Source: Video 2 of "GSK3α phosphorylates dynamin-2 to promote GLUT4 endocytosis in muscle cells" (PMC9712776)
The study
The authors use purified proteins, cultured muscle cells and mice to ask how the membrane-cutting enzyme dynamin-2 (Dyn2) and its binding partner Bin1, a membrane-curving protein, work together, and whether phosphorylation of Dyn2 matters.

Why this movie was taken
It compares three forms of Dyn2 in living C2C12 mouse myoblasts. Each cell carries Dyn2-mCherry (magenta) and normal Bin1-GFP (green), which marks Bin1 and the plasma-membrane tubules it is known to form when overexpressed. Three panels, one cell each: left, wild-type Dyn2; middle, S848A, in which serine 848 cannot be phosphorylated; right, S848E, which mimics phosphorylation there. Lattice light-sheet microscopy of whole cell volumes, shown as 3D views, one volume every 5 s; the printed clock runs from 0 to 895 s (stacks 0 to 179). Scale bars 10 µm. Playback 30 frames per second.

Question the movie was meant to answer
Does changing serine 848 of Dyn2 alter the shape or behaviour of Bin1-GFP-marked membranes over time?

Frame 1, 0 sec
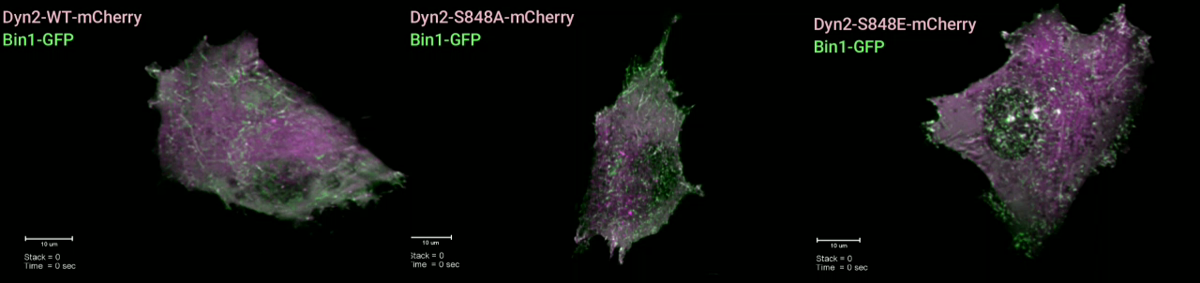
These myoblasts contain two partners with opposing effects on membrane. Bin1's N-BAR domain bends the plasma membrane into narrow tubules, resembling the early T-tubules of muscle, while its SH3 domain binds Dyn2's proline-rich tail. Dyn2 is a GTPase that assembles into helical collars around thin membrane necks and, on hydrolysing GTP, constricts and cuts them. In other C2C12 work, Bin1 inhibits Dyn2's GTPase, and Dyn2 that cannot bind Bin1 fails to support long tubules [PMC7949082]. Serine 848 lies in the proline-rich tail, so a charge there could plausibly weaken the Bin1 contact and either free Dyn2 to cut or leave tubules unstabilised; S848A and S848E test the two states.

In the wild-type cell, Bin1 already sits on many slender, sometimes curved tubules several micrometres long, and Dyn2 overlaps it on some of them, as expected if it binds without immediately severing them. Much Dyn2 is also diffuse, probably a cytosolic pool. The S848A cell carries short threads and many Bin1 puncta, dense toward its edges, and a bent Bin1-rich, Dyn2-poor rod about 5 µm long beside the nucleus. In the S848E cell Bin1 is mostly punctate, with bright spots holding both proteins clustered over the nuclear region, but a few fine threads are present, including a curved one near the outer margin. Puncta could be severed tubules, endocytic sites or tubules seen end-on, and with one cell per form, a single time point cannot show cutting.

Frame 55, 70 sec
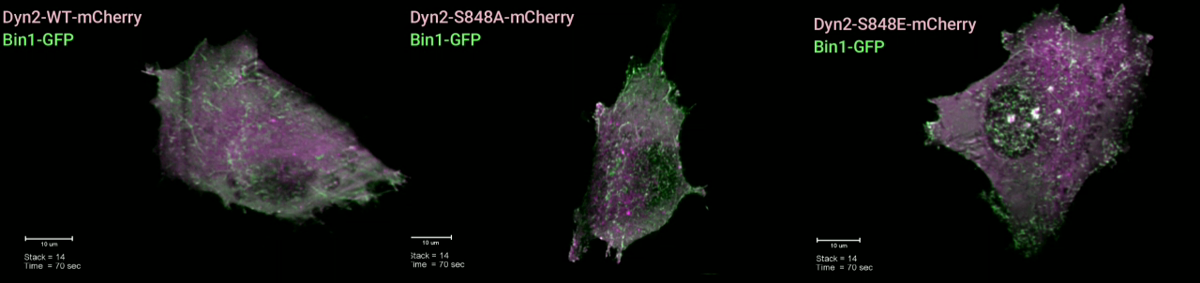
The wild-type cell keeps its tubule network but remodels it piece by piece. One long tubule on the side away from the tapered end persists through all 70 s, while a nearby tubule becomes longer or comes more fully into view. A side branch near the upper edge disappears within about 20 to 35 s, and the dense cluster there rearranges. Dyn2 elsewhere is known to cut endocytic necks within seconds of peaking, so a tubule lasting over a minute with Dyn2 available suggests that Bin1-coated membrane is largely protected. Other C2C12 work fits this: coexpressed Dyn2 slows both growth and shrinkage of Bin1 tubules [PMC7949082]. The lost branch could have been cut, retracted or shed its Bin1.

The S848A cell now shows clearer curved threads in its upper body, so tubules are probably still forming or extending there. The S848E cell stays mainly punctate: its large Dyn2–Bin1 clusters shift and regroup over the nuclear region rather than dispersing. Its curved thread near the outer margin nevertheless survives all 70 s, at first double-stranded, so S848E does not abolish elongated membranes. A sparse set of tubules fits more active cutting, but weaker tubule formation would look the same.

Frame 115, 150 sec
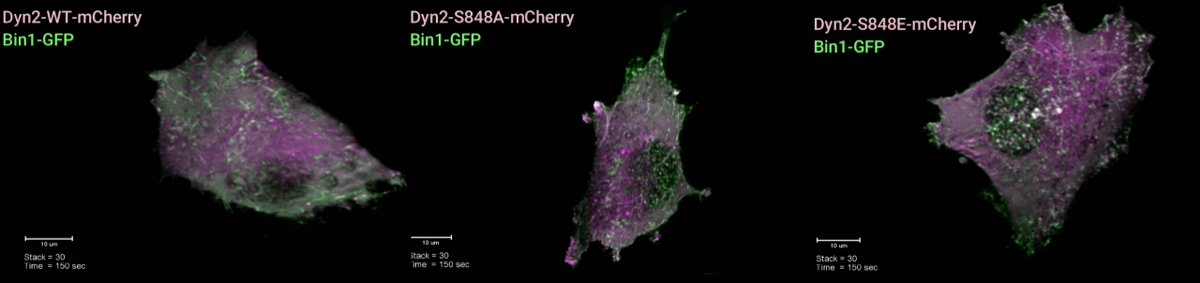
The S848E cell turns over its small Bin1 structures quickly while its large Dyn2–Bin1 clusters change slowly. Puncta across the cell body rearrange from one sampled time to the next, but the clusters over and beside the nuclear region stay close to where they were. One farther out fades within about 40 s, and the one over the nuclear region ends smaller. Small carriers being cut or moving would look like this, whereas the clusters are probably longer-lived endosomes or protein-rich membrane aggregates. Its curved thread near the outer margin lasts the whole 80 s.

The wild-type cell dismantles the long tubule that had persisted until 70 s. The clear stretch, some 6 to 7 µm long, fades from about 80 s, its far half first, and is gone by 95 to 100 s; a short neighbouring piece outlasts it. Progressive loss fits fragmentation, retraction or Bin1 leaving the membrane, and no break is resolved, so protection is at best temporary. Bin1 in this broad end then marks mostly short rods. The S848A cell enlarges a Dyn2- and Bin1-rich knob at its edge, probably a plasma-membrane protrusion.

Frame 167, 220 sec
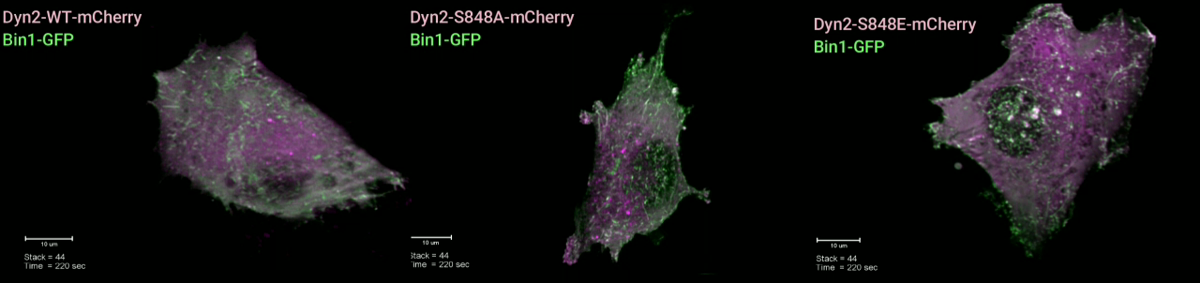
The S848E cell holds very different membrane lifetimes side by side. Its curved Bin1 thread near the outer margin, seen since the start, remains through all 70 s here, whereas two short parallel rods near the upper edge last until about 175 s and are gone by 185 s. If the thread is a tubule, phosphomimetic Dyn2 does not cut every one promptly, so local Bin1 coating, tension or actin probably also sets survival. The rods could have been cut, retracted or shed Bin1.

At this cell's upper outer corner, a rounded protrusion rich in both proteins swells from about 175 s, then narrows to a bright tip by 220 s, probably an actin-driven ruffle folding up. The large clusters mostly persist, and one beyond the nucleus brightens.

The S848A cell's edge knob dims after about 175 s, so its enlargement was transient. The wild-type cell still carries short rods and fine threads, without rebuilding a clear long tubule.

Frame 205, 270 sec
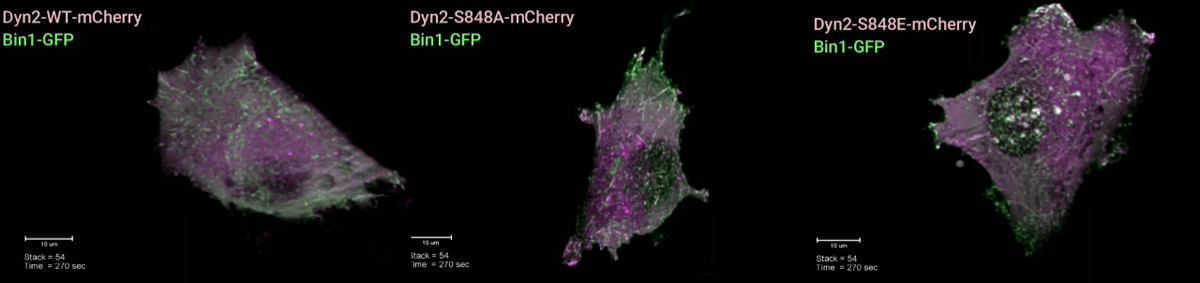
The S848A cell starts building long tubules across its upper body. From about 245 s a Bin1 thread extends inward from the cell edge, next to a bright Bin1-rich spot on the margin, and crosses roughly 7 µm by 260 s before meeting another thread in mid-body by 270 s. That is far faster than the 0.04 µm/s reported for Bin1 tubule growth in C2C12 cells [PMC7949082], so motor pulling, Bin1 coating an existing membrane or movement into view is more likely than growth by Bin1 alone.

The S848E cell reshapes one of its long-lived Dyn2-Bin1 clusters. The compact cluster beyond the nucleus, which brightened earlier, stretches from about 240 s and by 270 s is a bright head with a thin tail toward the nucleus. If it is an endosome, Bin1 is probably helping draw a tubule from it, or a motor is pulling one out. A protein aggregate being dragged could look similar, and no detached piece is visible. A small spot nearby dims at 255 s and brightens again from 260 s, at first with relatively more Dyn2, so partner balance can shift at individual sites.

Its curved thread near the outer margin survives, now more like several strands, so it may be a tubule bundle or a membrane fold. Faint long arcs beside the nucleus become clearer, and the upper edge brightens from about 235 s, probably by ruffling. The wild-type cell keeps its short rods and fine threads.

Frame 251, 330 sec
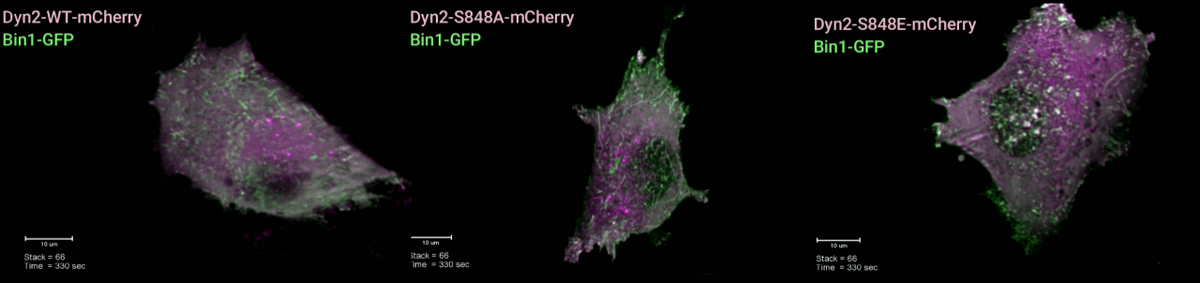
The S848A cell completes a network of long, crossing Bin1 threads in its upper body. By 280 to 290 s a thread about 10 µm long spans from the edge well across the cell, meeting others that run lengthwise, and the crossings stay clear to about 315 s. By 330 s the lengthwise threads have weakened while the crosswise one remains. Dyn2 that cannot be phosphorylated at 848 thus leaves room for extensive tubulation, as expected if it stays bound to Bin1, although the threads may follow cytoskeletal tracks. A knob rich in both proteins also brightens at its upper edge from about 285 s, probably a protrusion.

The S848E cell dismantles some elongated membranes while forming or revealing others. The stretched Dyn2-Bin1 cluster beyond the nucleus keeps its thin tail until about 290 s, then is compact from 300 s on. If it is an endosome, the tubule was cut off or drawn back in; no released fragment can be followed, so this is not clear scission. The nearby Dyn2-rich spot fades by about 300-310 s, through dispersal, movement or fusion.

At the outer margin, the multistranded thread thins to one or two fine lines by 300 s yet survives at 330 s. From about 310-320 s a second fine thread appears, running from near it toward the cell edge. Meanwhile, a straight thread near the upper edge disappears by 300 s, and the long arcs beside the nucleus fade by 330 s. The wild-type cell shows no comparably clear reorganisation.

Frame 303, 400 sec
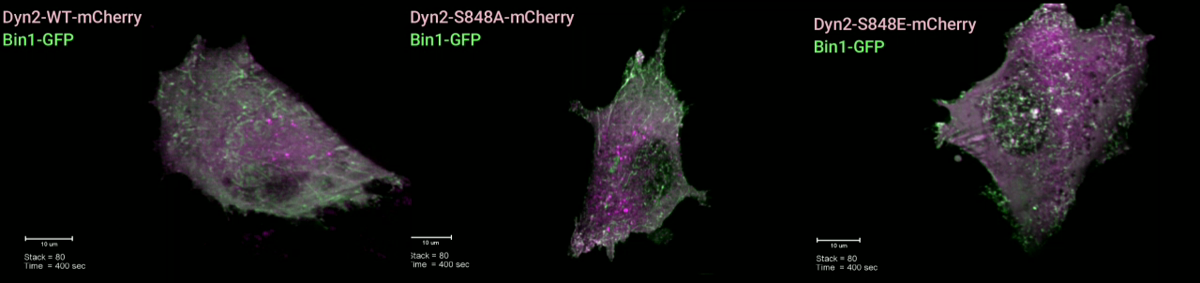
The S848E cell makes and loses long, thin membranes within tens of seconds while its largest Dyn2-Bin1 deposits concentrate into fewer sites. A straight thread near the upper edge becomes clear by 345 s and is gone by 375 s. The long arc beside the nucleus, faded at 330 s, reappears at about 345-355 s and fades again, so it may have moved in and out of view or lost and regained Bin1 rather than been cut. By contrast, the double-stranded thread at the outer margin survives to 400 s, keeping most of its length.

Over the nuclear region, the largest cluster brightens to about 365 s while two neighbours shrink or vanish, and a spot just outside brightens by 375 s. If these are endosomes, fusion could explain this, but no merger is visible; exchange of coat proteins or movement could also.

The S848A cell reshapes its thread network: a long crosswise thread is still clear at 360 s alongside lengthwise ones, but by 400 s the crossing has gone and fewer threads remain, mostly lengthwise. The wild-type cell keeps fine threads, some arcing around the nucleus.

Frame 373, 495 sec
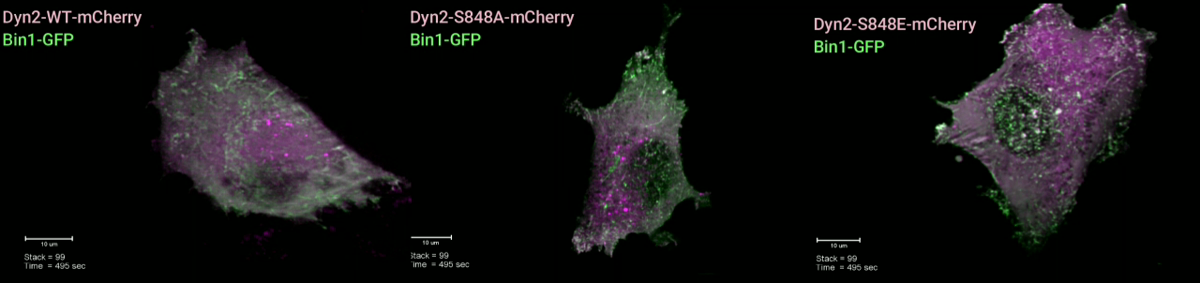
The S848E cell redistributes its Dyn2-Bin1 clusters rather than steadily consolidating them, so the concentration into fewer sites noted at 400 s was temporary. The largest cluster over the nuclear region dims by 415-445 s and brightens again by 475-495 s. A neighbour lower in that region brightens to about 445-460 s, then fades. The cluster just outside stays bright throughout. This suggests that individual sites repeatedly gain and lose coat proteins, or that small vesicles gather and separate there; no fusion or cutting can be resolved.

The thread at the outer margin survives all 95 s, strengthening the case that phosphomimetic Dyn2 leaves some elongated membranes uncut. Meanwhile, the cell's upper margin beyond the nucleus pushes out a folded edge rich in both proteins, prominent by 495 s and probably an actin-driven ruffle.

The wild-type cell remodels its upper corner: a thin spike, probably a filopodium, lengthens from about 430 s to 460 s, then bends over, and by 495 s a broader folded protrusion carrying Bin1 threads stands in its place. The S848A cell retains a few upper-body threads, with strong Bin1 puncta near its edges.

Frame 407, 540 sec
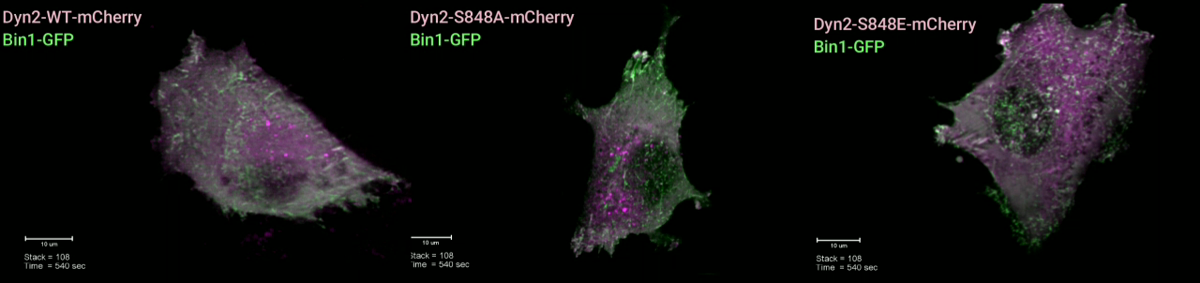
The S848E cell builds a new elongated membrane just as its longest-lived one weakens. By about 505-510 s a fine Bin1 thread, 5 to 6 µm long, runs from near the inner end of the outer-margin thread toward the cell edge, making a V, and it strengthens to 540 s, when it begins to continue inward past the junction. A similar thread appeared here at 310-320 s, so this may be a favoured site for tubule growth, perhaps guided by cytoskeleton or a membrane fold. The older thread, followed since the start, is fainter and broken by 540 s; trimming, retraction or Bin1 loss could explain this. A long arc near the upper edge also emerges by 520-530 s, then fades.

The clusters over the nuclear region shrink to fewer bright sites again, while the one just outside persists but becomes smaller. The upper ruffle compacts into a bright knot of both proteins, probably by folding.

The S848A cell brightens the knob of both proteins that has stood at its upper edge since about 285 s, splitting it into lobes by 520-540 s, which fits a ruffle being refolded more than a new protrusion. The wild-type cell keeps its fine threads.

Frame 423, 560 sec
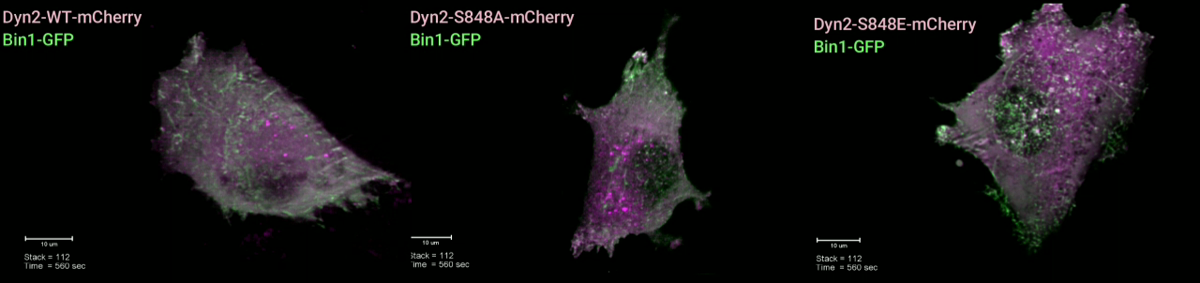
The S848E cell now depends on its newer membrane. The arm of the V that arose near 505 s stays a strong, continuous line through 560 s and at 545-550 s joins an arc running inward, about 10 µm in all, before the inner part fades. The older outer-margin thread is only a faint, broken line beside it. Neighbouring membranes in one cell thus differ in fate despite sharing the same phosphomimetic Dyn2, favouring local control, perhaps by Bin1 coat density or tension. The older line dims along its length, so Bin1 loss or a shift in depth explains it as well as cutting would.

Over the nuclear region, several Dyn2-Bin1 spots brighten again from 545 s, continuing the gain-and-loss cycle. A short thread shows beside the stable cluster just outside by 550 s and weakens by 560 s, perhaps a brief endosomal tubule.

The wild-type cell gains a long, angled Bin1 thread in its broad end, about 11 µm over its two arms: it is absent at 545 s and fully drawn by 555 s. That is too fast for ordinary Bin1 tubule growth (0.04 µm/s in C2C12 cells [PMC7949082]), so an existing membrane was probably coated, pulled or brought into view. In the S848A cell, Dyn2-rich, Bin1-poor puncta beside the nucleus continue to strengthen around the Bin1-rich rod, perhaps as an endosomal or Golgi-associated pool.

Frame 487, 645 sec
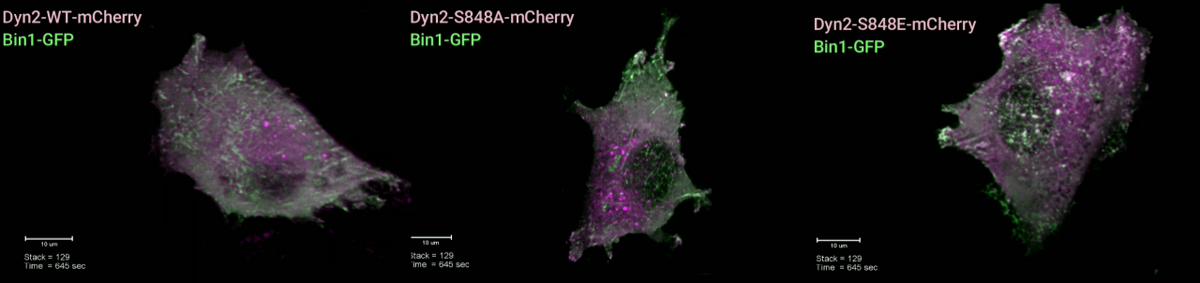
The S848E cell loses its newer outer-margin thread while the older one persists in weakened form. The newer arm is still a clear line at 580 s and is gone by 590 s, about 85 s after it formed. The older thread remains a faint, partly broken line in its original place to 645 s. A strong, freshly Bin1-coated membrane can therefore vanish within 5-10 s, which fits cutting, rapid retraction or movement out of view, while a fainter neighbour endures; signal strength alone does not predict survival. The parallel threads between the nucleus and upper edge also disappear by about 600 s, yet a long arc emerges above the nucleus by 630 s, so elongation continues.

A Dyn2-Bin1 spot beyond the nucleus dims around 600 s, then swells into a larger, irregular cluster by 630-645 s, perhaps through endosome gathering or renewed coat recruitment. The spot bordering the nucleus persists while bright sites over it diminish.

The wild-type cell's angled thread stays clear to about 625 s and is joined near its bend by a second thread running from the upper shoulder until about 640 s; its outer arm then weakens while the inner arm remains at 645 s. The S848A cell's upper body is almost free of threads at 600 s and has only one or two by 645 s, and it folds a lower corner, probably by ruffling.

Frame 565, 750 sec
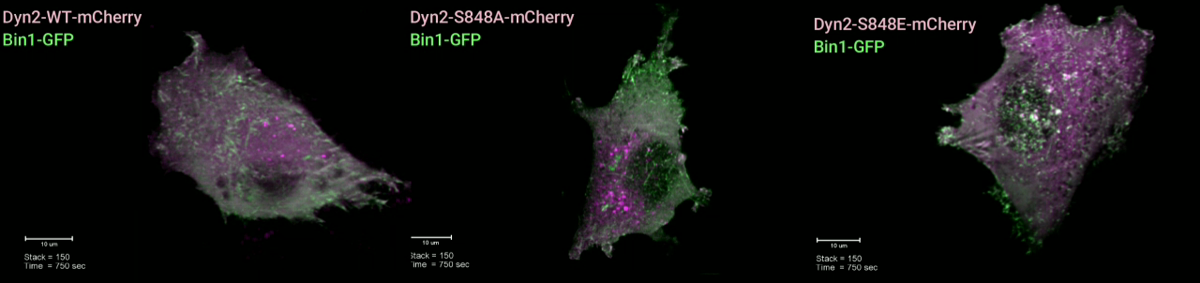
The S848E cell concentrates its Dyn2-Bin1 deposits over the nuclear region into one dominant site, then partly spreads them again. Several small spots at 645-665 s give way to a pair by 680 s and one large, bright cluster at 695-735 s, with other bright spots beside it again by 750 s. Endosomes gathering and separating would do this, as would coat proteins shifting between sites. The irregular cluster beyond the nucleus shrinks to a small spot by about 695 s, then regrows as an elongated body by 715-735 s, so its earlier swelling was one phase of a cycle. The spot bordering the nucleus persists.

The upper-corner ruffle loses its bright Dyn2-Bin1 rim from 680 s and is largely dim by 715 s, probably because the fold flattened. The oldest outer-margin thread comes and goes in place, clearer at 660 and 715-720 s than at 740 s, so it probably gains and loses Bin1 or shifts in depth. Fine threads also arise near the upper edge at 665 s and again by 735 s.

The wild-type cell's angled thread is gone by about 675 s, and by 750 s its broad end looks more punctate, with a straight thread beside the nucleus. The S848A cell shows fine threads crossing its nuclear region, one of them clear from about 715 to 750 s.

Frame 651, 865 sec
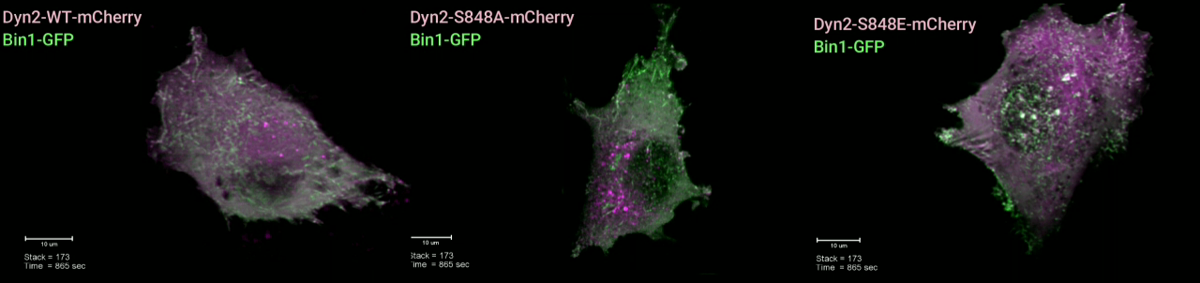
The S848E cell's Dyn2-Bin1 deposits settle into a steadier arrangement. Over the nuclear region, two bright spots are distinct by 785 s and hold nearly the same spacing to 865 s, while smaller neighbours come and go and the spot bordering the nucleus persists. Beyond the nucleus, the elongated body resolves into two spots that separate slightly by 805-825 s, then lie close together again at 865 s. Tethered endosomes, or two domains of one, would behave this way; neither fusion nor cutting is resolved.

Thinner membranes still turn over. The oldest outer-margin thread is last traced at about 760-765 s and cannot be picked out from 775 s, so cutting, retraction or Bin1 loss may have ended it after more than 12 minutes. Parallel Bin1 threads by the lower nuclear border show intermittently until 825 s and are gone by 845 s, whereas a small branched structure stands out beyond the nucleus at 845 s and is lost by 865 s.

The S848A cell rebuilds long threads in its upper body, two of them about 10 µm long at 800-845 s, one thick along its side and one running diagonally, so the sparse state at 600 s was reversible. Those over its nucleus fade. The wild-type cell again shows fine threads, including a long curved one along its outer side by 860-865 s.

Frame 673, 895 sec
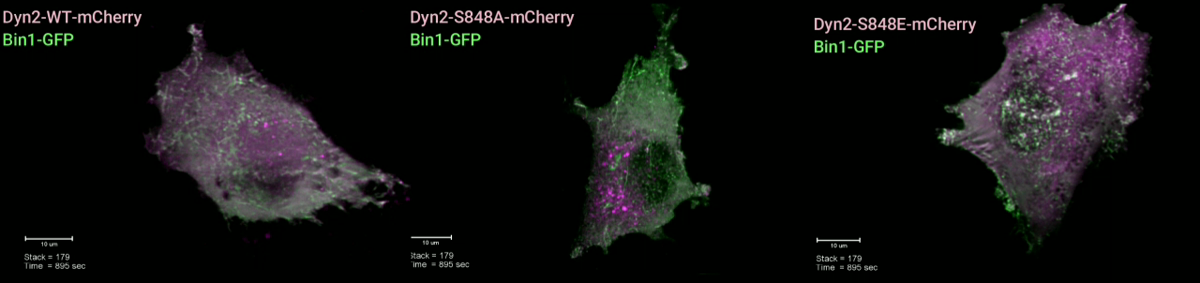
The S848E cell ends by loosening the arrangement that looked steady at 865 s. The two bright Dyn2-Bin1 spots over the nuclear region weaken, one from about 880-885 s and both by 895 s, when a row of fainter spots leads to the persistent one at the nuclear border. A spot at the opposite nuclear margin brightens from about 875 s. Beyond the nucleus, the two-part cluster shrinks to a smaller, dimmer elongated body. Coat loss, vesicle dispersal or movement would fit; no cut is resolved.

The wild-type cell again shows fine, partly branched Bin1 threads in its broad end, and its upper-corner protrusion stretches and brightens at the tip. The S848A cell's long upper-body threads dim to short pieces by 895 s, while its Dyn2-rich puncta and the Bin1-rich, Dyn2-poor rod remain beside the nucleus. That rod has kept its place since 0 s, so the steadiest elongated Bin1 structure here is one carrying little Dyn2.

Over 15 minutes, S848E stays the most punctate yet still makes tubule-like membranes, one lasting most of the movie. That fits increased cutting, but weaker tubule formation or stabilisation, or differing expression, could contribute, and one cell per form cannot separate them.

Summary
Bin1 bends plasma membrane into tubules and binds Dyn2, a GTPase that can constrict and cut them; tubule shape should reflect the balance between building, stabilising and cutting. All three cells remodelled their membranes continually. The wild-type cell began with tubules several micrometres long, lost its clearest one at 80-100 s, drew a new angled thread of about 11 µm at 550-555 s that lasted over a minute, and ended with partly branched threads. The S848A cell built a network of crossing threads, up to about 10 µm long, at 270-345 s, had almost none at 600 s, and made long ones again at 785-845 s. The S848E cell stayed the most punctate. Its Dyn2-Bin1 clusters over the nuclear region repeatedly gained and lost signal, concentrating at 695-735 s and weakening by 895 s. It still made threads: most lasted tens of seconds, but one at the outer margin was strong from 0 to about 530 s and traceable, intermittently, to about 765 s. Cutting, retraction, Bin1 loss and movement all remain possible, because no scission was resolved.

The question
The movie answers this partly. At 0 and 895 s, the wild-type cell carries a more extensive set of Bin1 threads, whereas Bin1 in the S848E cell is mainly in puncta and clusters. This fits phosphomimetic Dyn2 cutting more, but the difference already exists at 0 s, so the movie does not show it arising. S848E does not abolish elongation, as its threads at 220 and 495 s show. The S848A cell can form long, crossing threads (300 s), but they come and go, so it is not steadily more tubular than wild type. In other C2C12 work, Dyn2 without its proline-rich tail, which cannot bind Bin1, fails to support long tubules [PMC7949082], so weaker Bin1 binding could reduce tubules without more cutting. One cell per form, with unknown expression levels, cannot establish a mutation effect.

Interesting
1. In the S848A cell, Dyn2 puncta poor in Bin1 accumulate beside the nucleus, their area about doubling over the movie. They also about double in the wild-type cell by roughly 400 s, so this is not special to S848A. Dyn2 may gather on endosomes or Golgi independently of Bin1, or tagged protein may aggregate or enter lysosomes. Among these puncta in S848A sits a Bin1-rich, Dyn2-poor rod, about 5 µm long, in place from 0 to 895 s. Their presence is fairly certain, their identity is not. Organelle markers, a GTPase-dead control and lower light dose would test this.

2. In the S848E cell, neighbouring threads differ greatly in lifetime: one lasts over eight minutes at full strength, while an arm beside it forms at about 505 s and vanishes between 580 and 590 s. Local Bin1 density, tension or actin may set survival. I am fairly sure of these lifetimes. A separate membrane marker, actin drugs and faster imaging could distinguish cutting from Bin1 loss.

3. Long threads can appear within 5-15 s (S848A, 245-260 s; wild type, 545-555 s), far faster than reported Bin1 tubule growth of 0.04 µm/s [PMC7949082]. Motor pulling, sudden Bin1 coating of existing membrane or movement into view could explain this; confidence is moderate. A membrane dye with microtubule labelling would test it.

